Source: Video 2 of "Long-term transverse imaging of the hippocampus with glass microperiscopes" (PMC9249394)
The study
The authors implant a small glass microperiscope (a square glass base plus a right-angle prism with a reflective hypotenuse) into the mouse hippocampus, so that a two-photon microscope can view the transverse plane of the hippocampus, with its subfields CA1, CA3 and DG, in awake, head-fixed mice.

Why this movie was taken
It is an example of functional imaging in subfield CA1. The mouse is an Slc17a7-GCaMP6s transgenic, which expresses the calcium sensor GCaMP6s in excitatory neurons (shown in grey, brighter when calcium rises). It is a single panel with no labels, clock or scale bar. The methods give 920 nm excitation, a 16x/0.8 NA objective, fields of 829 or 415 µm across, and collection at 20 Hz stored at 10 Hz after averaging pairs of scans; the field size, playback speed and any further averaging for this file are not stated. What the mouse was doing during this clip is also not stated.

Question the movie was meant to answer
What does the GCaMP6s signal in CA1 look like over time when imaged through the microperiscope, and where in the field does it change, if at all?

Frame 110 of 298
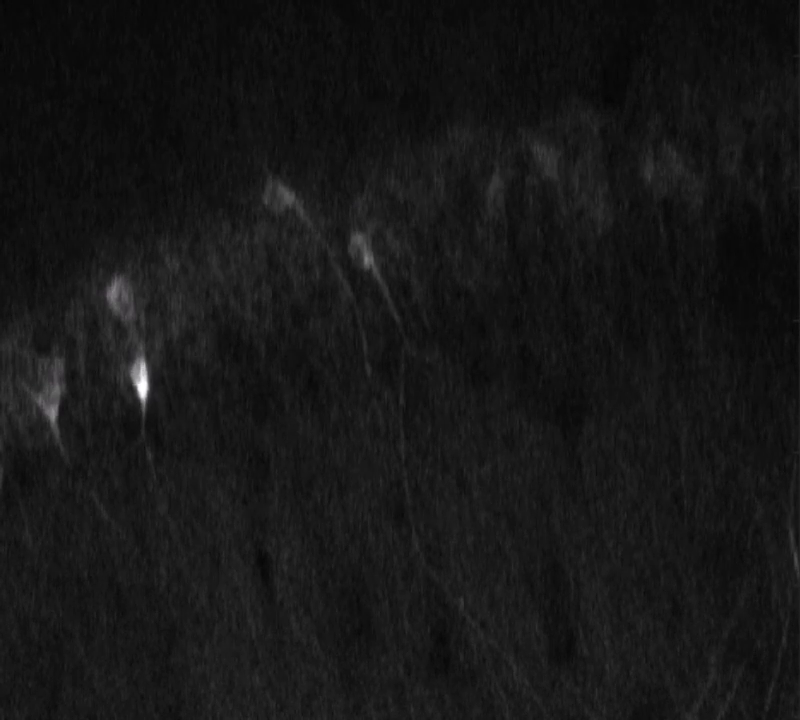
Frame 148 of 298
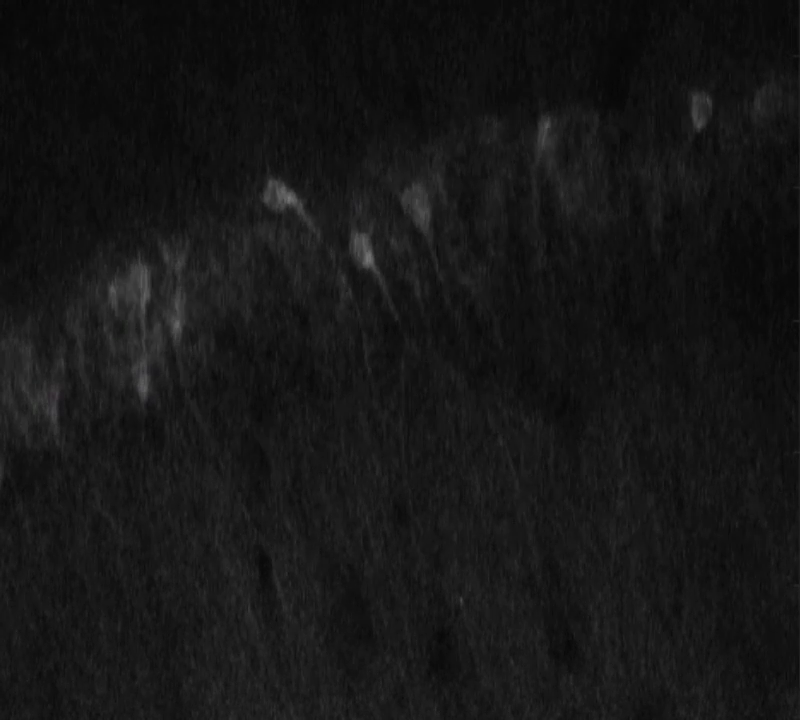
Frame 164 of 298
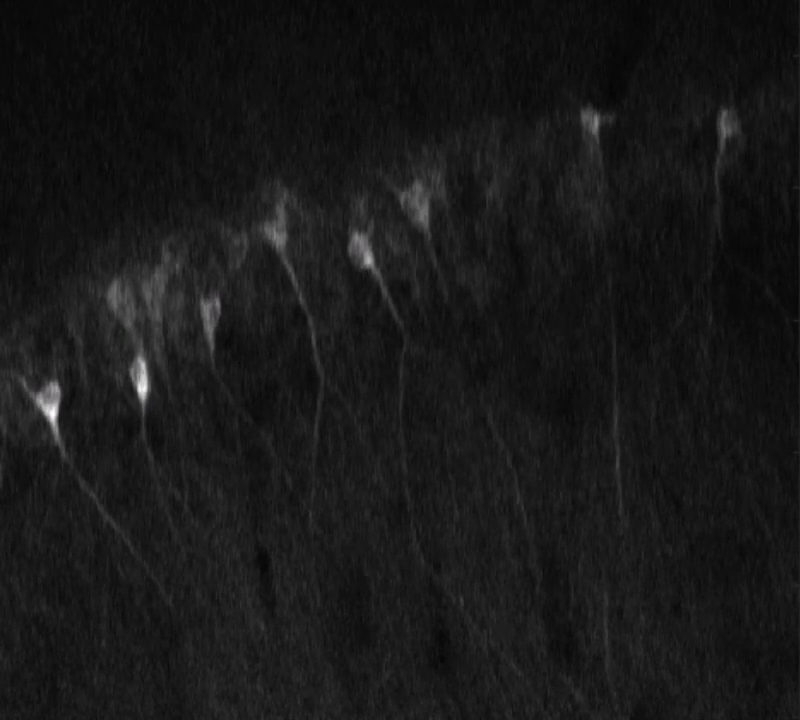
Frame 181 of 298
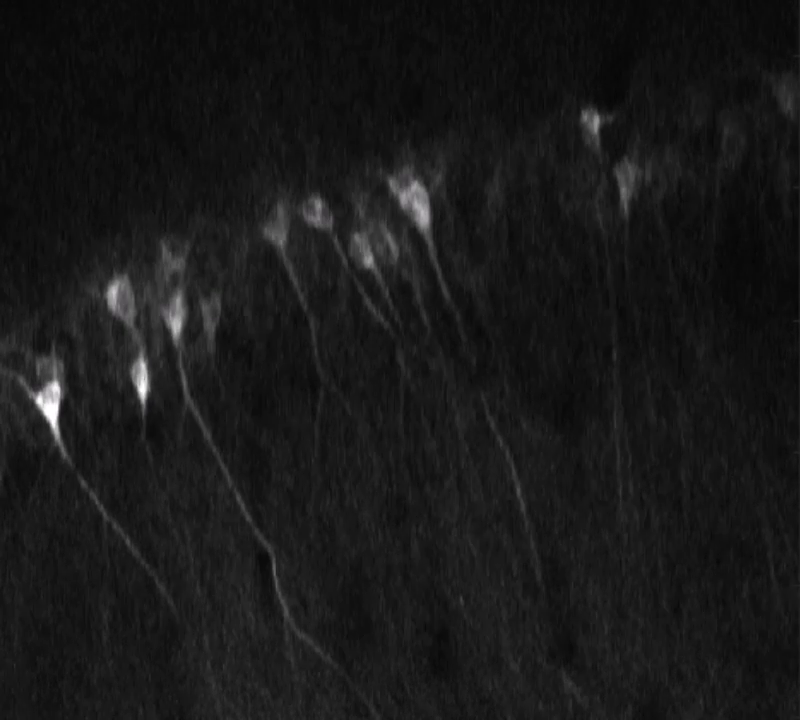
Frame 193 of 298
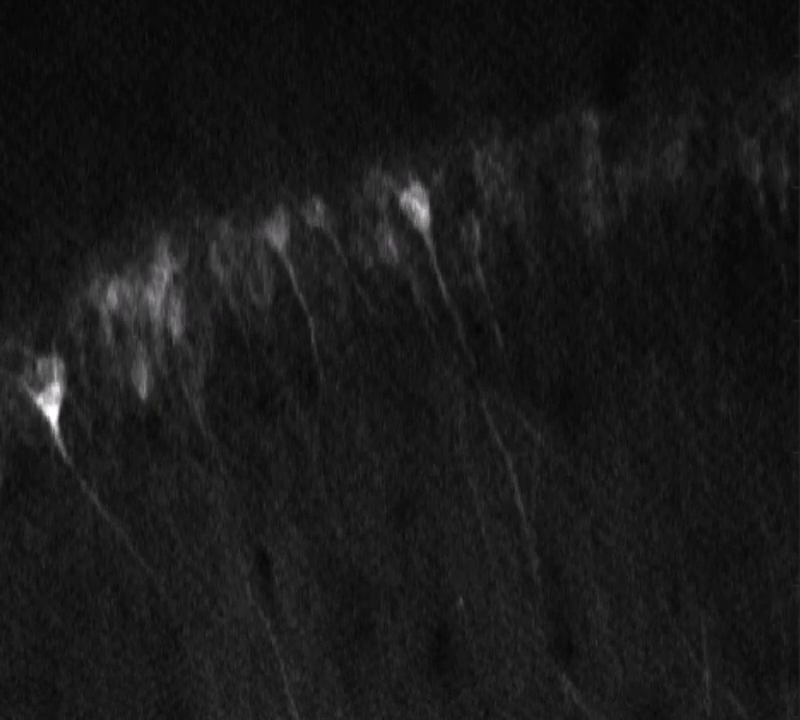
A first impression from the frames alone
Several of the same pyramidal cells seem to fire twice in a similar order, about 70 frames apart. Frames: a near-end soma with a diagonal dendrite is bright at 94 while the spindle cell is still dim. The spindle cell peaks near 102, and the slender bending-dendrite neuron and the large mid-layer neuron are active around 136-145. At 162 a soma at the same near-end site, with the same diagonal dendrite, is bright again. The spindle cell peaks near 171, and the slender and large mid-layer neurons follow by 179-187. The notes list some cells as returning, but not this shared order and not the triangular cell as a repeater. Established: CA1 assemblies can repeat as sequences during laps or internally generated activity. Inference: this may be a partly repeated sequence that runs faster the second time. It is not exact, because the mid-layer pair and other cells break the order, and two repeats could be chance.

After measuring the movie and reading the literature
Four cells fire twice; repeated order is unproven
Four recognisable hippocampal CA1 neurons each light up twice in this movie, in a loosely similar order, but across all the neurons active in both periods the order does not repeat beyond chance, so the clip does not establish a repeated firing sequence.

The claim is that several CA1 pyramidal neurons fire twice in a similar order, about 70 frames apart. It needs the order to repeat across active cells more than chance allows. That test came out against it. The test that would settle the rest, a longer recording with position and speed, cannot be run here.

What is seen is plain. Four of four named cells fire in both windows, and they are the same neurons: onset images show the same outlines and dendrites, while other cells lighting up at these sites do not match. Drift, splicing and saturation are negligible.

The order is only coarse. Triangle and spindle lead (91 and 94; then 155 and 157 at 25% rise), and the other two follow (127 and 128; then 162 and 173). At 10% rise the first two tie in the second window. The mid-layer cell joins soon after the spindle, not at 179-187. The triangle reaches its maximum after the spindle there, and the spindle fires near 23 and 238-252 without it.

Across all sites active in both windows, order does not repeat: rho is -0.17 to -0.27 unmerged and -0.33 to 0.08 once duplicate sites are merged (12 to 25 sites, p 0.36 to 0.92). Between 1.4 and 7.5% of four-site sets keep their order, within the permuted range. Many equally good quartets could have been picked.

Some measurements lean the other way. A pixel-based match for these windows is nominally above shuffles (p 0.0125 to 0.05), and p is 0.02 in the right part of the field without the triangle, spindle and slender somata, at a different pace. A forward match beats the valid reversed one (0.044 against 0.020). However, masking just the four somata reduces the score from 0.040 to 0.004, below all 150 random masks, though those removed less signal. The excess sits in the cells that were chosen for matching. A repeat over 20% of the field would have scored about 0.17; one confined to a few cells cannot be told from chance.

The clip does show some recurrence at other lags (lag 190), so laps or shared states are possible; this was not traced to cells and behaviour is not given.

The best account is irregular firing plus selection, with a two- to four-cell assembly or unreliable laps remaining possible. The source paper shows repeated single-cell transients and place cells over laps, but no such order. The nearest opened study finds CA1 place cells active in about 72% of laps on the same kind of track. Nothing is established as new.

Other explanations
1. Laps on the circular track with unreliable place cells (about 10%). For: the paper images mice on a 61 cm track with 26% CA1 place cells. Elsewhere in this clip population activity does partly recur: mean similarity peaks at lag 190 at 0.019, above the shuffled maximum's 95th percentile of 0.015, and other segments scored higher than the stated one (frames 55 against 136, 1 against 194). Against: all-cell order absent for the stated windows; at lags 60-80 mean similarity is -0.018 to -0.032, close to the shuffled 95th percentile at lags 60-70 and below it from 72. Behaviour is not stated.
2. A very small assembly, chiefly triangle plus spindle (about 8%). For: spindle follows by 3 and 0-3 frames; masking the triangle region or the spindle region lowers the score to 0.020 or 0.029, while masking slender or mid-layer raises it to 0.048-0.050. Against: the spindle fires without the triangle at about 23 and 238-252; two coincidences only.
3. Shared slow state such as running or arousal (can coexist with all). For: field mean rises from 22.1 at frame 151 to 25.0 at 191, many onsets at 158-190. It gives co-activity, not order. No speed record.
4. Different or overlapping cells (about 1%): excluded for the four cells by dendrites, though the cell just above the triangle adds to its late brightness.
5. Splicing or drift (below 1%): a check.

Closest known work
Nearest opened: PMC7906988 (passages): head-fixed mice on the same kind of floating track; CA1 place cells active in about 72% of laps. Same: CA1 cells firing again in repeated passes. Different: it has position and many laps; this clip has neither.
PMC9249394 (source, opened): repeated single-cell transients and place fields; no cross-cell temporal order.
PMC3964823 (opened at passages): two-photon CA1 sequences locked to stimuli; a supplement says they were not detectable in spontaneous activity.
Villette et al. 2015, internally recurring hippocampal sequences: seen only as a reference in PMC9363116 (opened at passages), not read; a lead only.
PMC10781645 (abstract only): minute-scale sequences in entorhinal cortex.
Left as new: nothing established; the twice-firing of four cells is ordinary.

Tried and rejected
NMF with 80 components gave mixed cells; onset events, dendrite-matched onset images and regions of interest were used instead. The first reversed-order control (0.091) crossed the self-similarity diagonal and is invalid; redone in a check. Removing four large boxes (score -0.001) took out 30% of pixels and 49% of signal, and 6.7% of random masks did as much, so that test alone is weak; the four-somata mask replaces it. Recurrence between other segments (frames 55 against 136, 1 against 194, lag 190) exceeds shuffles in some tests but was not traced to cells and is not claimed. The hand-placed slender-dendrite region in a check missed the dendrite. Detection is automatic: merging changes the count of sites (12-25) and rho (-0.33 to 0.08) but not the outcome.

